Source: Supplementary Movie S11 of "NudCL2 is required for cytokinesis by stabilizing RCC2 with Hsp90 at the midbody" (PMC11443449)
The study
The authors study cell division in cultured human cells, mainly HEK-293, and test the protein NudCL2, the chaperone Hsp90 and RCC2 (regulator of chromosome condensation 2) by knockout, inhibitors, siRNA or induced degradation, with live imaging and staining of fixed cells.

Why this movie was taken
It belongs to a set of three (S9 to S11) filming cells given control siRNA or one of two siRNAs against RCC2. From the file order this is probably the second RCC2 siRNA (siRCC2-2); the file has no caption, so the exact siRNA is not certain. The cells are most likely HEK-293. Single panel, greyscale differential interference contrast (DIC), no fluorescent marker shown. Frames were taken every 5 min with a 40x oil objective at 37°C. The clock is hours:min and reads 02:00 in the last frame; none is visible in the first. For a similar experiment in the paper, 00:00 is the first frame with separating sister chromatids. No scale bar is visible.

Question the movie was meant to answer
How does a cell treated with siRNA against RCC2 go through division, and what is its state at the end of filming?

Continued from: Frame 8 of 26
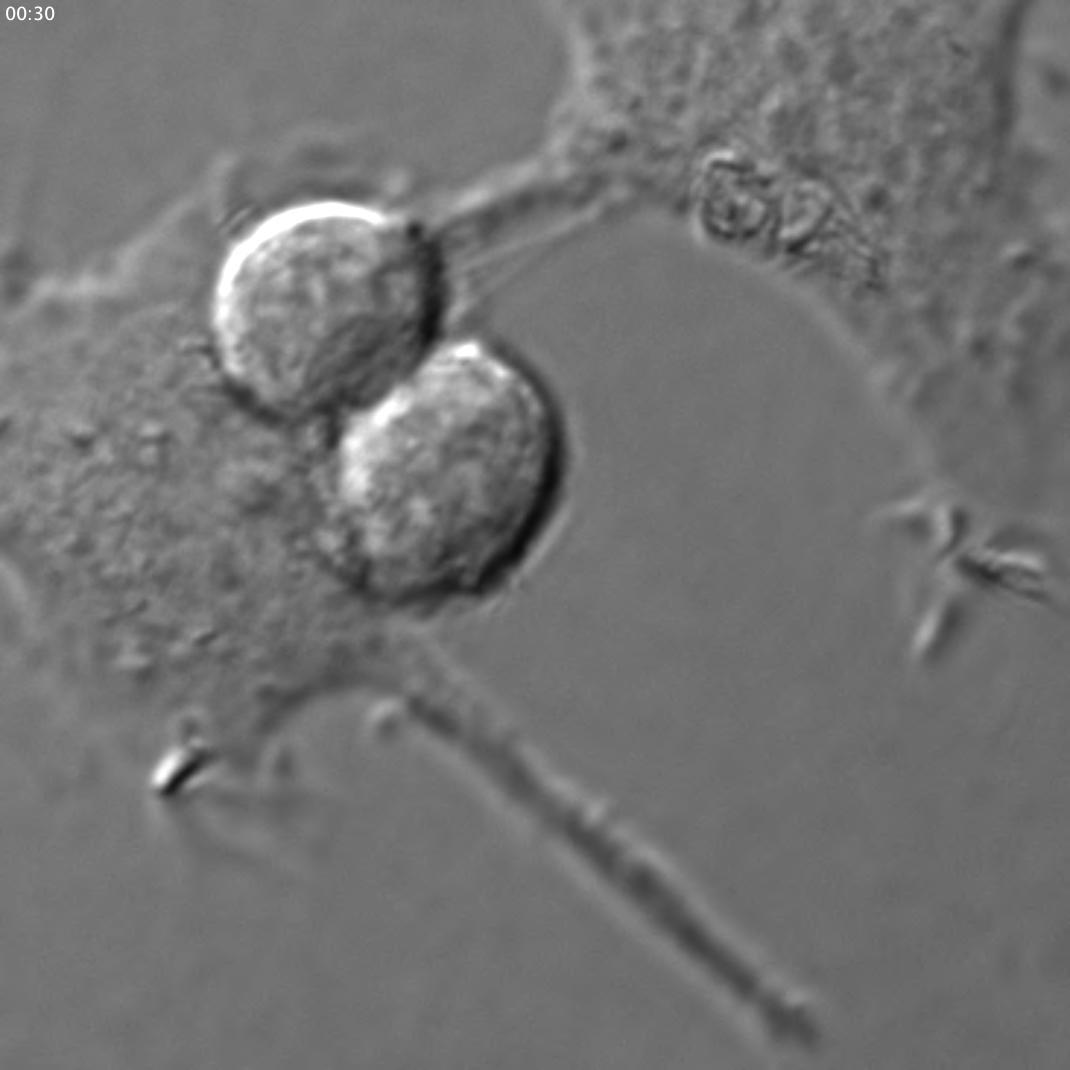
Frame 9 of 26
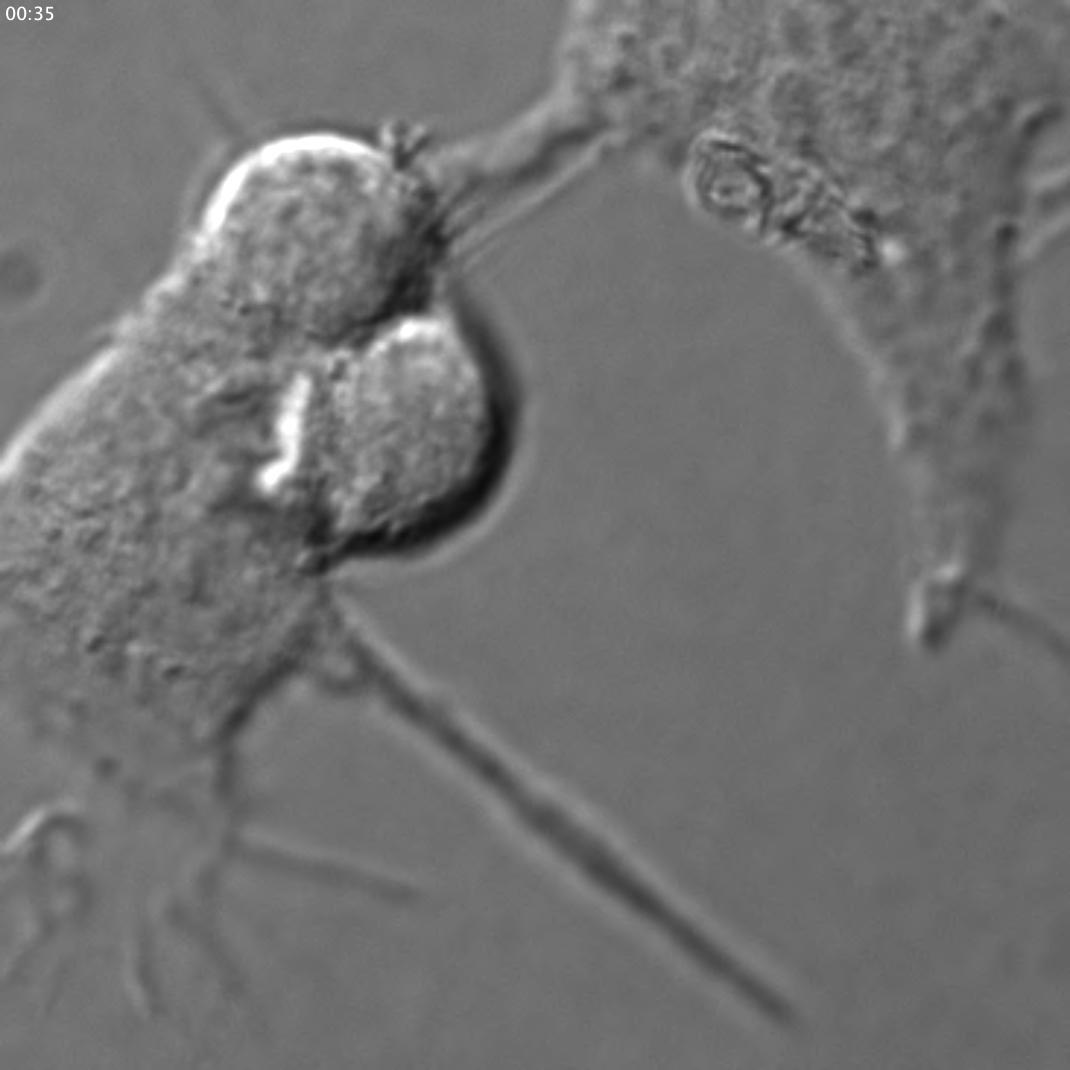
The daughters are losing their rounded form on the side facing the spread neighbour, which may be the start of respreading: falling cortical tension and new adhesions would let them flatten. The smaller daughter's steep border there has disappeared into the neighbour's surface, and the larger one's has softened, while their free sides stay domed. The neighbour could instead be thickening against or over them. A sharp ridge beside the larger daughter is probably a membrane fold or ruffle, but its owner is unclear.

The neighbour has withdrawn the broad lamella beyond the smaller daughter, leaving a taut edge, and extended a ruffled fan at its opposite end. The lamella I described was therefore transient. The pair has shifted again, consistent with the neighbour's contraction dragging it.

The cleft between the daughters persists, so the furrow has not visibly regressed. The smaller daughter's lens-shaped area is gone, weakening its reading as a nucleus. Abscission remains unresolved.

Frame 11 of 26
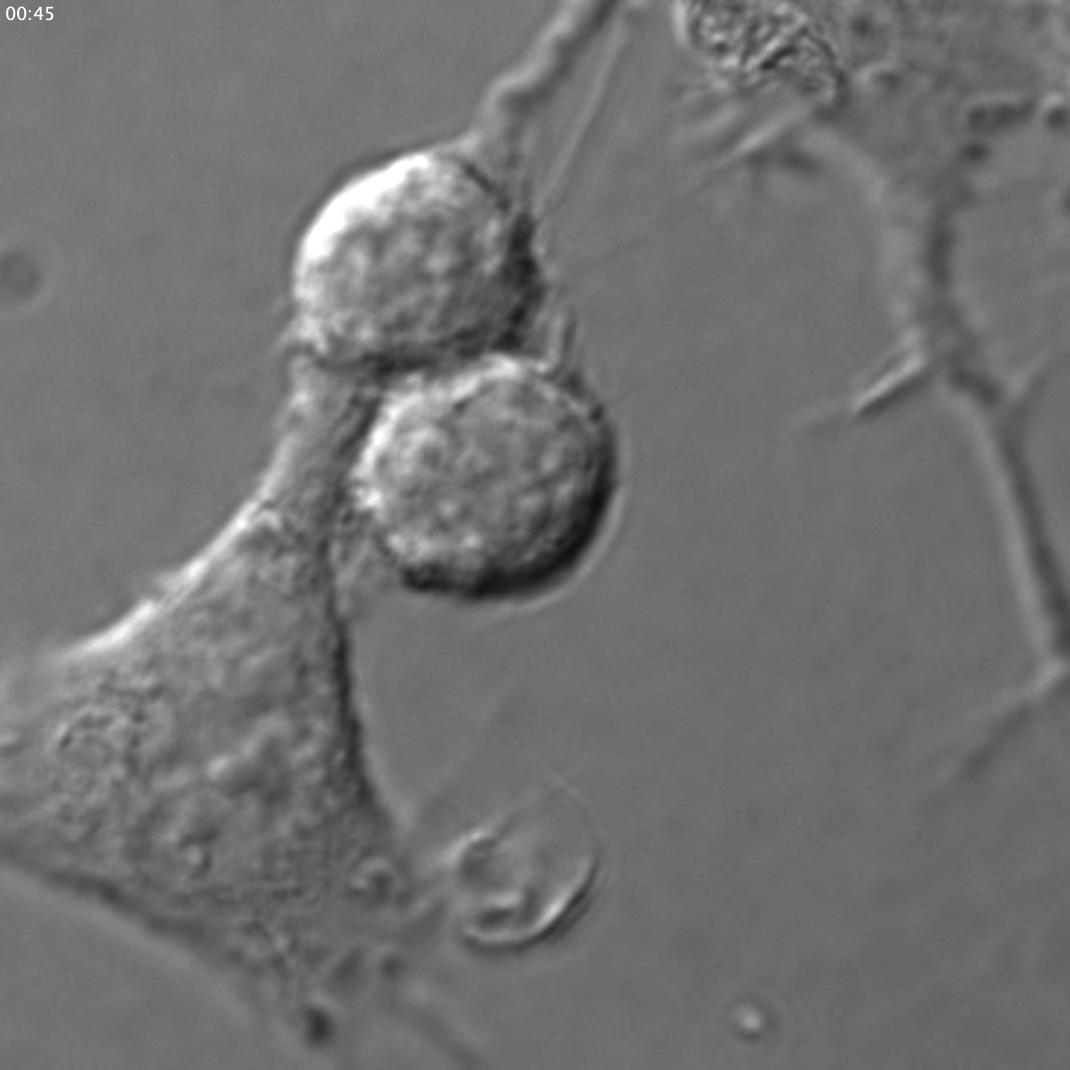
The daughters are still round 45 minutes after presumed anaphase onset, and the spread neighbour is drawing away from them. By 00:40 both had regained clear borders on the side facing the neighbour, and by 00:45 the larger one, briefly oval, was nearly circular. The softened borders I read as possible respreading were therefore more likely the neighbour lying against or over them. The ridge beside the larger daughter also vanished within five minutes, as a transient membrane fold would.

The neighbour has narrowed into an arm that still reaches the smaller daughter, while its long process has retracted and a small ruffled lamella now fans out nearby. A strand from the cell on the other side has thinned, so the pair is probably tethered between two moving cells.

The daughters stay paired across a sharp cleft, so the furrow holds. Neither a bridge nor nuclei can be resolved. In the companion film of a normally dividing cell, one daughter is flat by now, the other is a spindle shape, and a bridge is stretched between them. The pair here has not crawled apart in that way, which could reflect slow mitotic exit, weak adhesion or simply its perch against a neighbour.

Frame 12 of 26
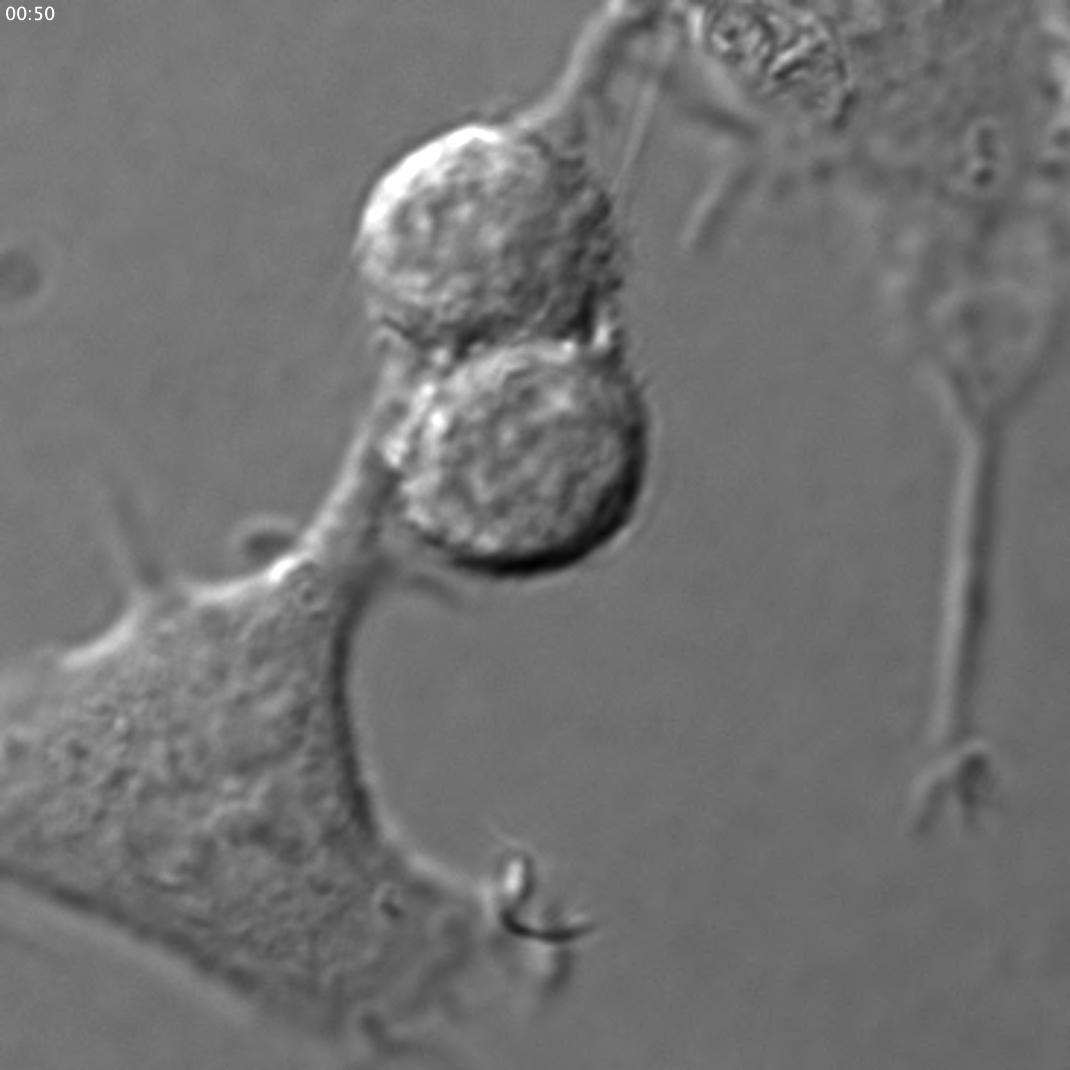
The daughters are being drawn toward the cell beyond the smaller daughter, as expected if the strand on that side is pulling harder than the spread neighbour's arm. Both have moved that way within five minutes, while the arm has thinned and the neighbour's free edge has bowed inward under tension. The neighbour therefore no longer carries the pair, as I suggested earlier. The strand now widens where it meets the smaller daughter, so it could be that daughter's own process rather than a tether from the other cell.

The smaller daughter's margin on the strand side has become broader, lower and rough, perhaps from early respreading or small blebs. Since similar softening was transient before, it needs to persist to count. The larger daughter remains taut and domed.

Small projections span the edges of the cleft, but I cannot tell membrane folds from a bridge. The furrow has held for about 35 minutes since it closed; abscission remains unresolved.

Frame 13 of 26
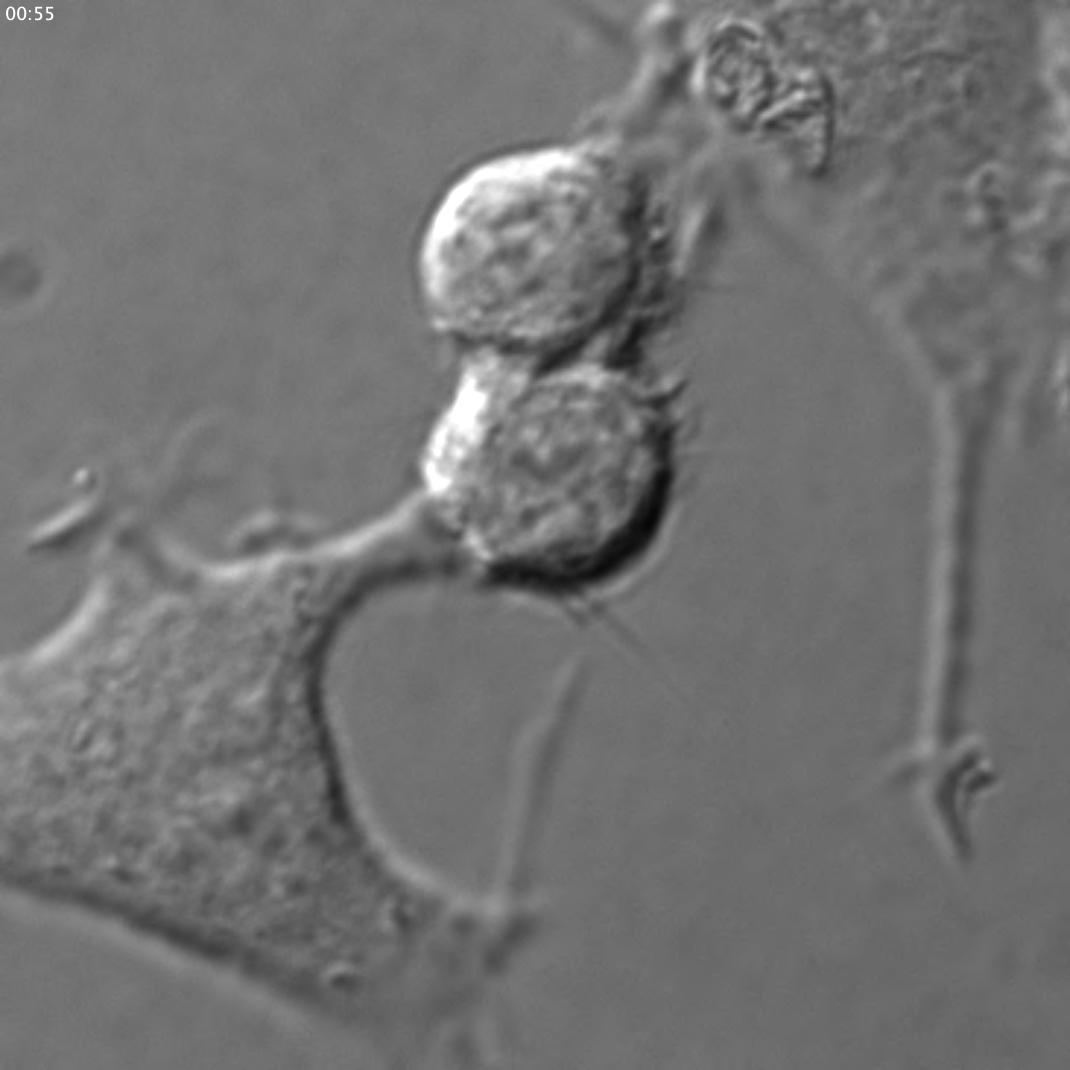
The smaller daughter may be beginning to respread on the side facing the other cell. The rough margin there has persisted and become a low, ruffled skirt beside a narrower, still-domed body, as expected if new adhesions and actin-driven protrusion are flattening its edge first. A sheet from the other cell underneath would look similar. The larger daughter stays rounded but now has short spikes and fine fibres at its free margin, probably filopodia or retraction fibres.

The pair has again moved toward the other cell, so the pull on that side still dominates. The spread neighbour's arm has swung and now seems to meet the larger daughter's flank rather than running up to the cleft. A thick ridge there reaches across to the smaller daughter. It is broader than the stretched, thinned bridge that a normally dividing companion cell has by this time, so it may be the arm's end or a bulge of the larger daughter. A wide bridge that has not matured would look much the same.

The cleft persists elsewhere, so furrow regression is not evident, and abscission remains unresolved.

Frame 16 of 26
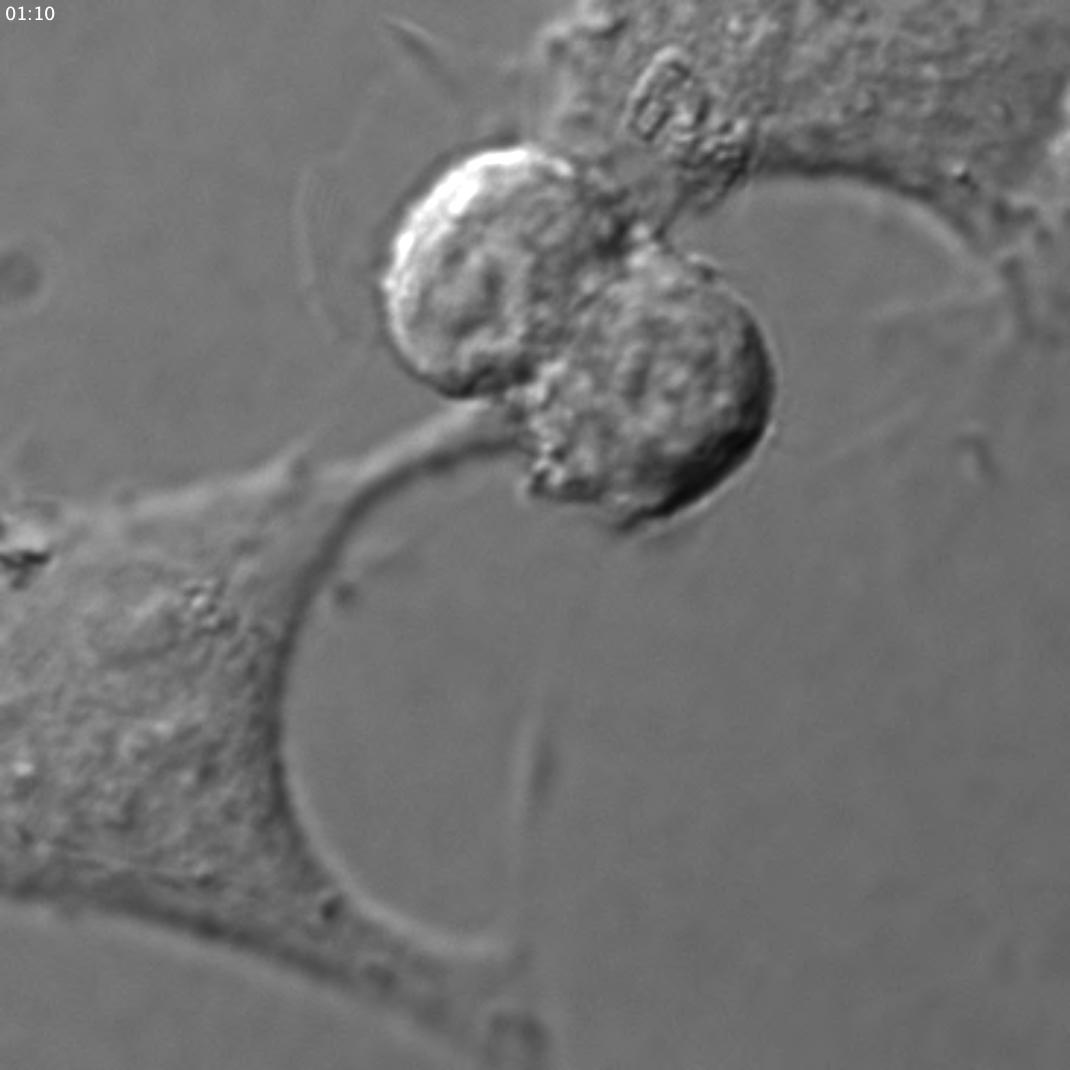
The daughters are being packed against each other, probably pushed and pulled by the two cells that hold them: the other cell has retracted its long process and moved up against the pair. The cleft was still sharp at 01:05. By 01:10 rough cytoplasm or membrane covers the middle of their contact, but notches remain at both ends and an irregular boundary can still be followed between them. One daughter partly overlapping the other, or renewed adhesion, explains this best. If the intercellular bridge is still uncut and the cortex there poorly anchored, it could also be widening, but nothing here shows the cells fusing.

The thick ridge between them shrank and was no longer visible by 01:05, so it was either not a bridge or has turned out of view. The smaller daughter's skirt has not grown into a spreading edge, which weakens my respreading reading. The larger daughter instead now has a ragged margin near the neighbour's arm, perhaps from ruffles or small blebs. An oval area in the smaller daughter may be a re-forming nucleus.

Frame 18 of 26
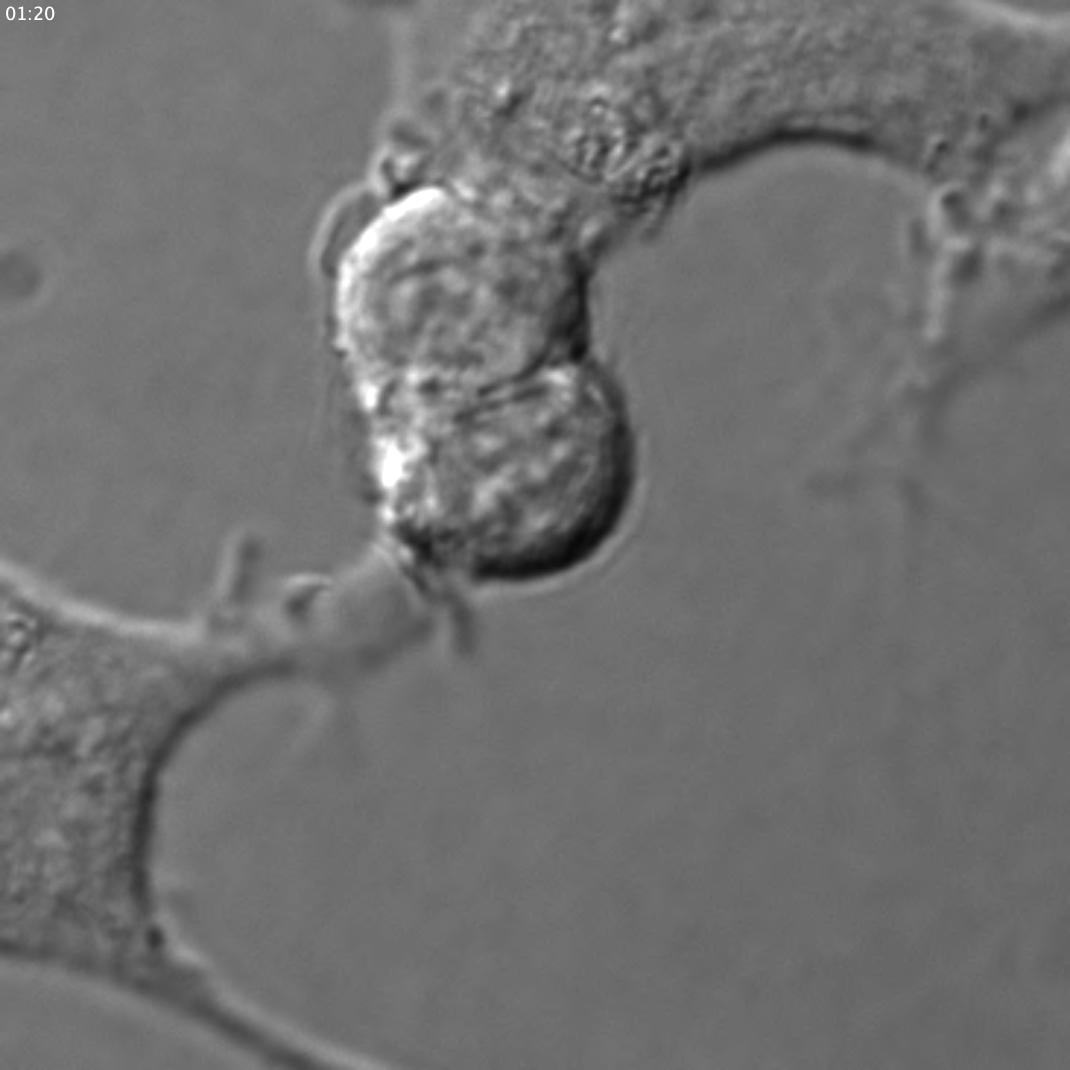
The daughters remain separated by a boundary, which favours overlap over fusion for the rough contact seen at 01:10. At 01:15 their borders overlapped and were hard to trace. By 01:20 the pair had swung into line between the two neighbours, and a sharp seam now runs inward from the notch on one side. On the opposite side the notch has filled with rough material and the outline runs almost unbroken across both cells. The daughters are probably pressing together or partly overlapping there, but a widened bridge on that side is not excluded, and abscission remains unresolved.

The oval area in the smaller daughter has persisted as a rounder, smoother-textured region, strengthening its reading as a re-forming nucleus. The other cell has pushed further against that daughter, and a thin flap of uncertain ownership has folded along its free side. The spread neighbour's arm still reaches the larger daughter. Neither daughter has flattened 80 minutes after presumed anaphase onset.

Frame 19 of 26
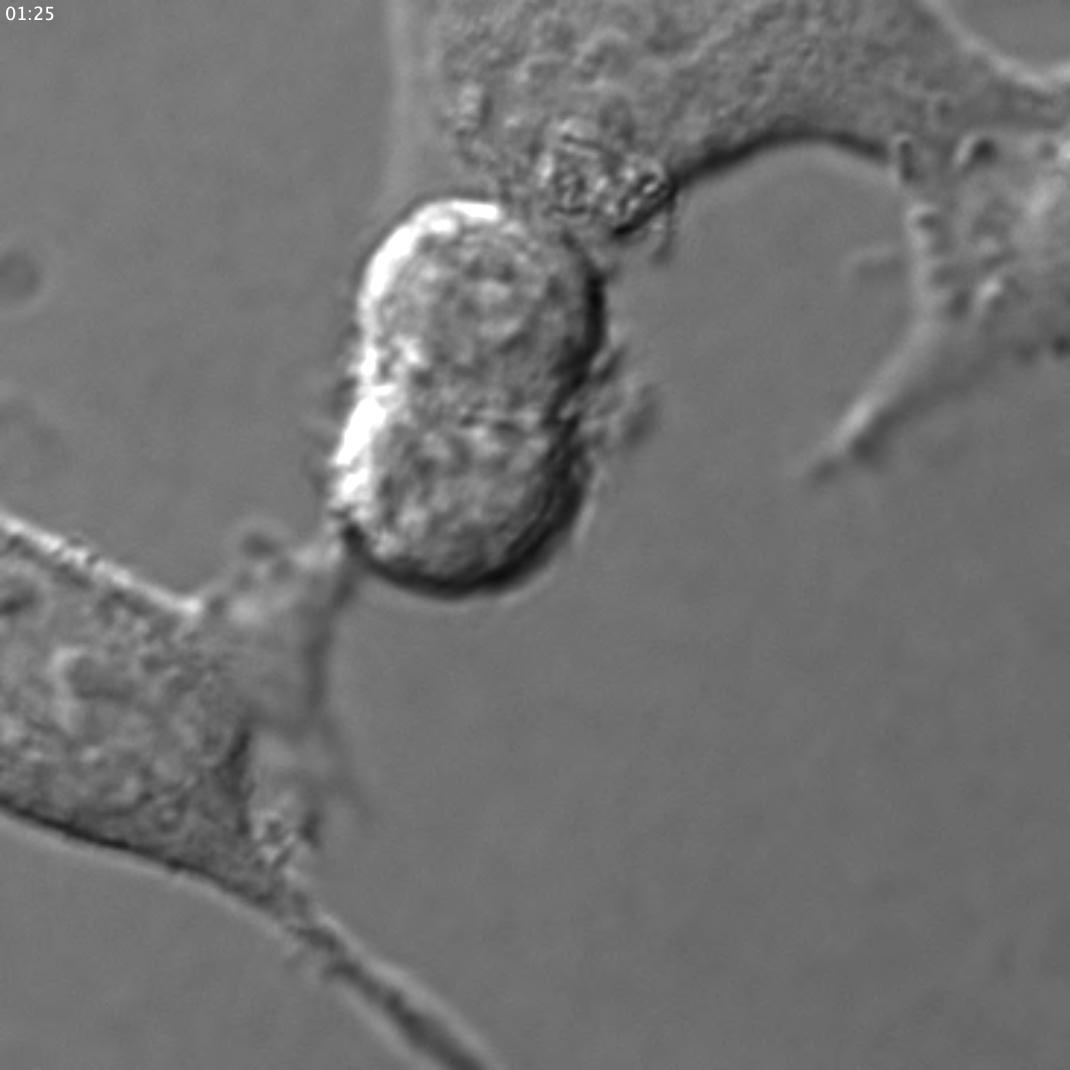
The two daughters are packing into a compact capsule, pressed end to end between the cells that hold them. The pair has straightened and is a little shorter than before. The waist stays indented on both sides, including the side whose notch had been filled with rough material five minutes ago. The sharp seam has faded, yet a faint rough line still crosses about half of the waist. Two tightly pressed cortices, with the plane between them now tilted to the optical axis, would give this picture. Loss of cortical anchoring around an uncut bridge could also let the daughters start to rejoin, but the returning notch argues against extensive merging.

The flap beside the smaller daughter is gone, while a small ruffle of uncertain ownership has appeared outside the waist on the opposite side. The smaller daughter's border with the other cell is clearer, and the spread neighbour's arm has broadened against the larger daughter. The presumed nucleus is harder to outline. Both halves remain domed, so respreading is still not evident.

